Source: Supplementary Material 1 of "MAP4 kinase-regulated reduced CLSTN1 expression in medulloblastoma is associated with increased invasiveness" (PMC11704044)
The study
The authors examine the expression, location and function of CLSTN1, a neuronal membrane protein linked to vesicle transport, in cultured human medulloblastoma cells, and its relation to MAP4 kinases.

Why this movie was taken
It is part of the live-imaging description of CLSTN1 in cells. UW228 cells stably overexpress CLSTN1 tagged with mNeonGreen; the single channel is shown in greyscale, brighter meaning more tagged protein. No actin, membrane or nuclear marker is shown. Single panel, Leica SP8 confocal, 63x objective, one frame every 30 s, printed clock 0 to 630 s, 22 frames. Scale bar 5 µm. The methods mention solvent (DMSO) or MAP4K inhibitor treatment for 24 h; no treatment is stated for this file.

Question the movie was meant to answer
Where is tagged CLSTN1 in a living cell, and how does its distribution change over about 10 minutes?

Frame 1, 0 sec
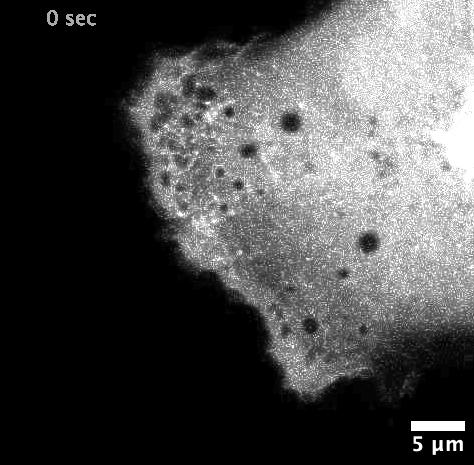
The system is the thin, spread margin of a UW228 medulloblastoma cell overexpressing CLSTN1-mNeonGreen. CLSTN1 crosses the membrane once, with a cadherin-type outer domain and a cytoplasmic tail. In neurons that tail binds kinesin-1 light chain, linking cargo vesicles from the Golgi and endosomes to microtubule transport. Cell margins move when actin pushes the membrane outward and it ruffles, retracts or folds back to engulf fluid. The movie asks where CLSTN1 sits in this machinery and whether it redistributes over ten minutes.

At the start, CLSTN1 reaches the outermost edge of a broad, irregular margin. The signal saturates deep in the cell, where a companion movie of the same cell (Supplementary Movie 2) shows a compact, Golgi-like cluster beside the nucleus. The even haze elsewhere may be plasma membrane, ER or excess tagged protein. In other cells full-length CLSTN1 is rarely found on the surface because its outer domain is cut off (PMC3414480), so surface signal cannot be assumed.

Round compartments up to about 2 µm across exclude the protein. Small ones crowd behind one stretch of the edge, amid bright CLSTN1 patches, while the largest lie deeper. That would suit macropinosomes forming at ruffles and maturing inward, but lipid droplets or other vacuoles would also look dark. The large deep ones show no CLSTN1 rim above the surrounding haze. Whether the edge is advancing is not yet known.

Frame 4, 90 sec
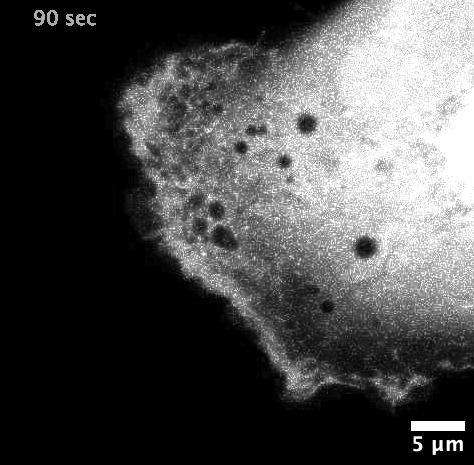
The margin is ruffling and probably taking up fluid, and its vacuoles travel inward. One vacuole behind the crowded edge moves about 3.5 µm toward the cell body in 90 s, its larger neighbour about 1.5 µm, and one near the lower tip also heads inward, while the deepest hardly moves. Actin retrograde flow or dynein transport could produce such centripetal motion; neither is visible.

At 60 s dim pockets, the largest 2 to 3 µm wide, lie at the left edge outside the bright margin. They could be open ruffles or cups; only a faint fringe is left by 90 s, and their closure is not seen. Between 60 and 90 s a cluster of CLSTN1-free compartments, the largest about 2.5 µm long, appears several micrometres farther in, where only small dark areas lay before. That speed favours macropinocytosis over lipid droplets, and medulloblastoma cells of another line do take up dextran this way (PMC5955425), though fusion or entry into focus remains possible.

CLSTN1 now seems to form a bright band along the lower edge with a dimmer zone behind. This coincides with a change of focal level at 60 s, when the thin lower margin dims while the perinuclear signal rises, so the contrast cannot be credited to redistribution. A continuous border joins the lower tip to a formerly separate patch, and the corner and left edge have advanced about 1 µm.

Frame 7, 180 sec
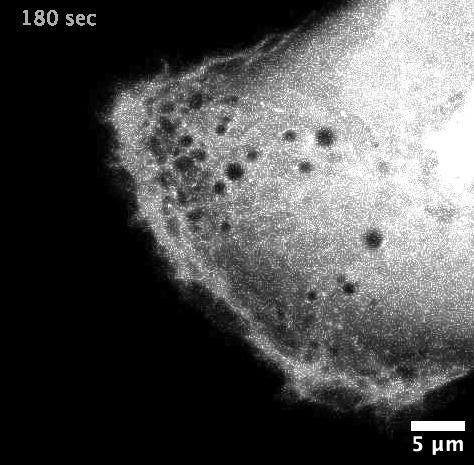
The margin keeps making compartments while its outline advances. The corner's outer face, the left edge and the lower edge each push out about 1 to 2 µm, filling the notch between the two lower tips. Only the corner's upper flank pulls back, by about 1 to 1.5 µm, to a smoother border. Actin-driven protrusion along most of the front and local retraction at its flank would explain this. The peripheral CLSTN1 band follows the advancing edge through the whole interval; since the focal level reached at 60 s is largely kept, its persistence does not show that the band is newly formed.

The large irregular compartments behind the edge become angular, surrounding a CLSTN1-containing area at 120 s, and mostly round ones occupy the region afterwards. In epithelial cells, nascent macropinosomes are likewise irregular while actin squeezes them inward, then become round (PMC8590015), though individual identities are uncertain here. More dark compartments now crowd the upper corner, separated by CLSTN1-containing walls, but selective rim recruitment is not evident.

Inward travel is uneven: one compartment barely moves for 60 s, then apparently jumps about 2.5 µm in 30 s, while neighbours creep. Intermittent motor transport, or sudden passage through a gap in the actin network, fits this better than uniform actin flow alone.

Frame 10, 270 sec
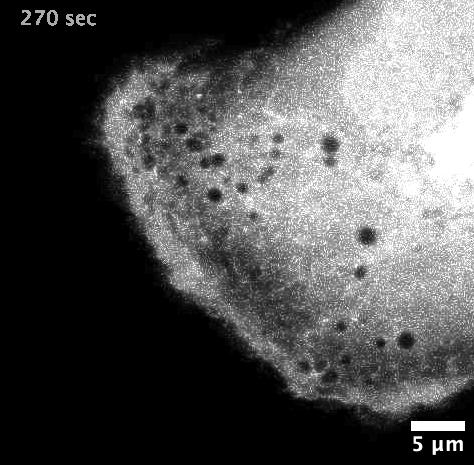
The margin now seems to make fluid-filled compartments at two places, which supports macropinocytosis as a continuing activity. Behind the lower edge, a row of small CLSTN1-free compartments lies against the band at 210 s. By 240 s a round vacuole about 1.6 µm wide sits just inward, and it moves another 1.6 µm by 270 s. Small vacuoles may have fused, or a larger one may have closed or entered focus. The caution is real, because another vacuole in the dim zone behind the left edge is clear only at 240 s.

In the upper crowd, an elongated compartment about 2.3 µm long can probably be followed as it rounds up, moves inward about 3.5 µm in 60 s and narrows to about 1.2 µm. Macropinosomes elsewhere shrink by losing ions and water (PMC9203271), but a height change could also do this. Deeper in, a small vacuole now touches a large, slow one; fusion is not shown.

The corner's upper flank pushes back out about 1 to 1.5 µm by 240 s and partly gives this up by 270 s, as a ruffling edge would, while the outer face adds about 1 µm. CLSTN1 still follows the edge in a band roughly 2.5 µm wide at the corner, without lasting enrichment around vacuoles.

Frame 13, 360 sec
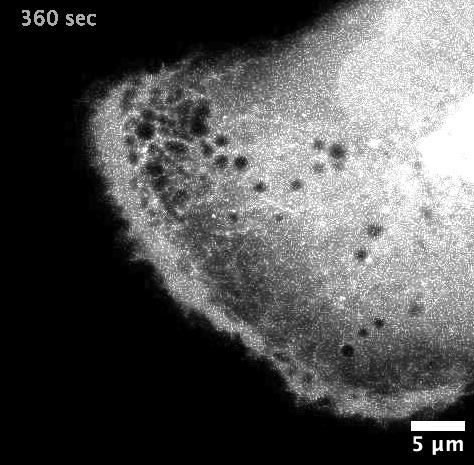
The upper corner goes through a burst of compartment formation while it protrudes another 1 to 1.5 µm. Between 300 and 360 s, scattered vacuoles there give way to a dense pack of CLSTN1-free spaces just behind the CLSTN1 band. One apparently grows from about 1.6 to 2.5 µm in 30 s, then looks lobed, as expected if neighbours fuse or press together. Such growth at a protruding edge fits ruffles closing into macropinosomes and argues against lipid droplets. Bright CLSTN1-containing walls separate the spaces; tagged membrane or squeezed cytoplasm could each explain them.

The lower edge briefly shows a thin fold at 330 s, and most of its small compartments are gone by 360 s, so activity now favours the corner.

Deeper in, small vacuoles travel about 4 µm inward and gather beside the large, slow one, perhaps along shared microtubule tracks, without visible fusion. That vacuole has narrowed from about 1.9 µm at the start to 1.3 to 1.5 µm. The deepest vacuole and its small neighbour both nearly vanish at 330 s and reappear at 360 s, the larger one paler, while a third near the lower margin only fades. Vertical movement therefore explains part of the fading, and apparent shrinkage here cannot be taken at face value.

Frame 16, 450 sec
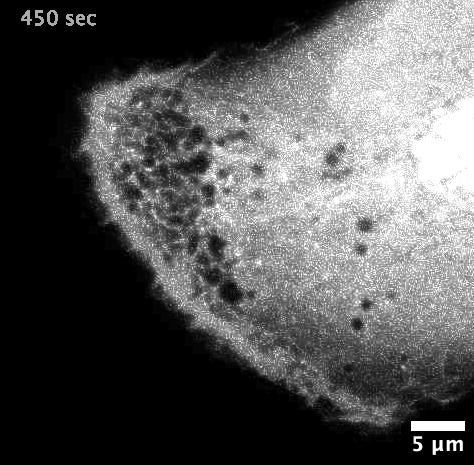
The margin extends its compartment-making from the upper corner down along the left edge, with the corner advancing less than 1 µm. The corner pack is mostly separate round vacuoles about 1 µm wide at 390 s, but by 420 s larger, elongated CLSTN1-free spaces lie among them, so fusion or crowding probably continues.

At 420 s a new cluster of small vacuoles appears behind the left edge, just inside the CLSTN1 band, where almost none were visible 30 s earlier. By 450 s fewer, larger ones, up to about 2 µm, lie slightly deeper. Small macropinosomes probably form and then fuse, although no closure or fusion is resolved. The formerly dim zone nearby also brightens, so thickening or a focus shift may contribute.

Near the lower tip, a vacuole moves steadily inward by about 2.5 µm, its neighbours keeping pace, which fits actin flow as well as motors. The large deep vacuole gives way to a loose group of smaller ones; shrinkage, splitting and vertical movement remain possible. CLSTN1 still marks the edge and the walls between vacuoles, without a lasting coat on individual ones.

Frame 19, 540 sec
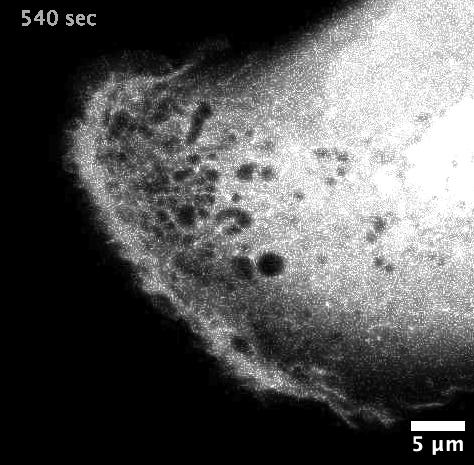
The margin keeps making compartments, and one can now be followed inward. The largest vacuole behind the left edge travels about 4.5 µm toward the cell body, fastest in the first 30 s. It looks elongated at 480 s but round by 510 s, keeping a width of about 2 to 2.3 µm. Rounding without lasting shrinkage suggests a relaxing fluid-filled macropinosome.

The pack behind the edge fills with roughly 1 µm vacuoles at 480 s and stays crowded at 510 s. By 540 s many near the edge are indistinct, while clearer ones lie deeper. The focal level shifts at that moment, because the thin margin dims as the perinuclear signal rises, so their loss cannot be read as clearance or fusion. A 4 µm slot in the corner and a curved compartment farther in could be fusing vacuoles or closing folds.

Deep in the cell, the small vacuoles stay separate and the large one does not return, favouring splitting or shrinkage over a brief focus shift. The corner and the left and lower-left edges advance about 1 to 2 µm with their CLSTN1 band, still without a lasting coat on the tracked vacuole. The far lower border instead thins into faint strands and recedes from 510 s. This starts before the focus change, so some withdrawal or lifting is probably real.

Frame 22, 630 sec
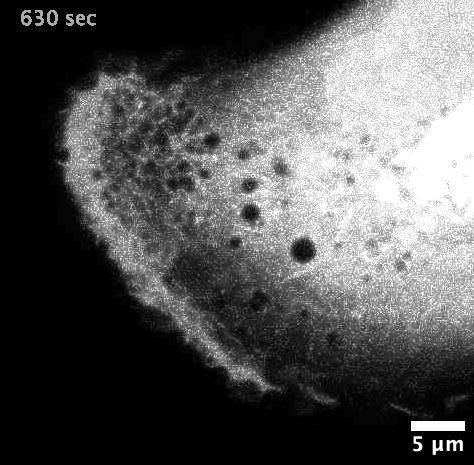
The margin matures the compartments it made earlier, and their shapes clarify two structures left open. The curved compartment becomes a single round vacuole about 1.8 µm wide by 570 s and then nearly keeps that size. The corner slot probably rounds up too, into a vacuole about 1.4 µm wide. Relaxing, fluid-filled macropinosomes would behave this way, more readily than lipid droplets. The tracked vacuole moves another 3.3 µm toward the cell body, unevenly, without shrinking. Its neighbour fades by 570 s; since the tracked one does not grow, focus loss is likelier than fusion.

The left-edge pack largely disappears by 600 s, while the corner stays crowded with CLSTN1-walled vacuoles. The focal level stays where it moved at 540 s, so some of the missing vacuoles may simply lie outside it. Several dim membrane loops, up to about 2 µm, stand outside the left edge at 570 and 600 s; they may be ruffles or open cups, most are gone by 630 s, and uptake is unseen.

The corner and left edge advance about 1 µm while the far lower border breaks into strands. Its earlier thinning suggests withdrawal or lifting, with the focus change exaggerating the loss. Over the movie, CLSTN1 stays at the moving edge without a lasting vacuole coat; its role remains untested.

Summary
The spread margin of this UW228 cell advances while producing dark, CLSTN1-excluding compartments that move toward the cell body. At 0 sec the margin is irregular. By 180 sec the notch between the lower tips has filled and a CLSTN1-rich band follows the edge. The corner and left edge move out fairly steadily, at roughly 0.6 to 0.7 µm per minute, and end about 6 to 7 µm ahead. Companion movies of the same cell show a neighbouring cell staying in place and the Golgi-like cluster shifting about 3 µm toward this front, so stage drift does not explain the advance. The far lower border thins from 510 sec and breaks up by 630 sec, partly through a focus change. Compartments crowd the corner at 360 sec and the left edge from 420 to 450 sec. Some round up and travel inward; one about 2.2 µm wide crosses some 8 µm from 450 to 630 sec without lasting shrinkage.

The likeliest account is that actin-driven ruffles trap fluid as macropinosomes, which relax to spheres and are carried inward by actin squeezing or flow, motors or both. In epithelial cells, new macropinosomes are irregular while pushed through cortical actin and round later (PMC8590015). Formation behind active edges argues against lipid droplets. Actin, microtubules, membrane closure and fluid uptake are not shown, so this mechanism remains an inference.

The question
The movie answers it partly. Tagged CLSTN1 extends to the outermost visible margin, forms a haze through the spread region and is brightest in a compact perinuclear cluster, probably the Golgi, resolved in Supplementary Movie 2. From 180 to 630 sec its band moves with the advancing edge. CLSTN1 also lies between crowded compartments (360 and 450 sec), but the large tracked vacuole shows no lasting coat. Changes of focal level at 60 and 540 sec dim the thin margin and brighten the perinuclear signal, so they must not be read as redistribution. The frames cannot separate plasma membrane from ER, intact protein from cleaved fragments, or enrichment from thickness and folding. Overexpression, noise, saturation and 30 s sampling hide weak coats and fast vesicles. CLSTN1's function and the effect of MAP4K inhibition are not tested.

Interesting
First, the cell repeatedly makes probable macropinosomes at shifting sites, visible at 360 and 450 sec. This could be constitutive fluid uptake or an effect of overexpression. DAOY medulloblastoma cells take up dextran, more so with HGF, and EIPA or a MAP4K4 inhibitor blocks the HGF-induced uptake (PMC5955425), so MAP4K signalling may control what is seen here. I am moderately confident. Dextran uptake, with and without EIPA or MAP4K inhibitor, in parental, CLSTN1-depleted and mNeonGreen-only UW228 cells would test this.

Second, the corner has no distinct CLSTN1 band at 0 sec, but from 180 sec a nearly vacuole-free band about 2.5 to 3.5 µm wide lies ahead of the vacuoles and keeps that width as the edge advances. Dense lamellipodial actin might exclude vacuoles, which would then form or collect behind it. The pattern is clear but its cause is uncertain. Imaging LifeAct and a membrane marker in three dimensions, then inhibiting Arp2/3, would test this and correct for thickness.

Third, two large deep vacuoles narrow from about 1.9 µm to 1.3 to 1.5 µm by 360 sec, and by 630 sec many compartments near the cell body are under 1 µm. Macropinosomes in macrophages shrink by losing ions and water (PMC9203271), and division is possible too. My confidence is low because the vacuoles also pale as if leaving focus. Fast z-stacks of dextran-filled vacuoles, with PIKfyve inhibition, would help to distinguish these possibilities.

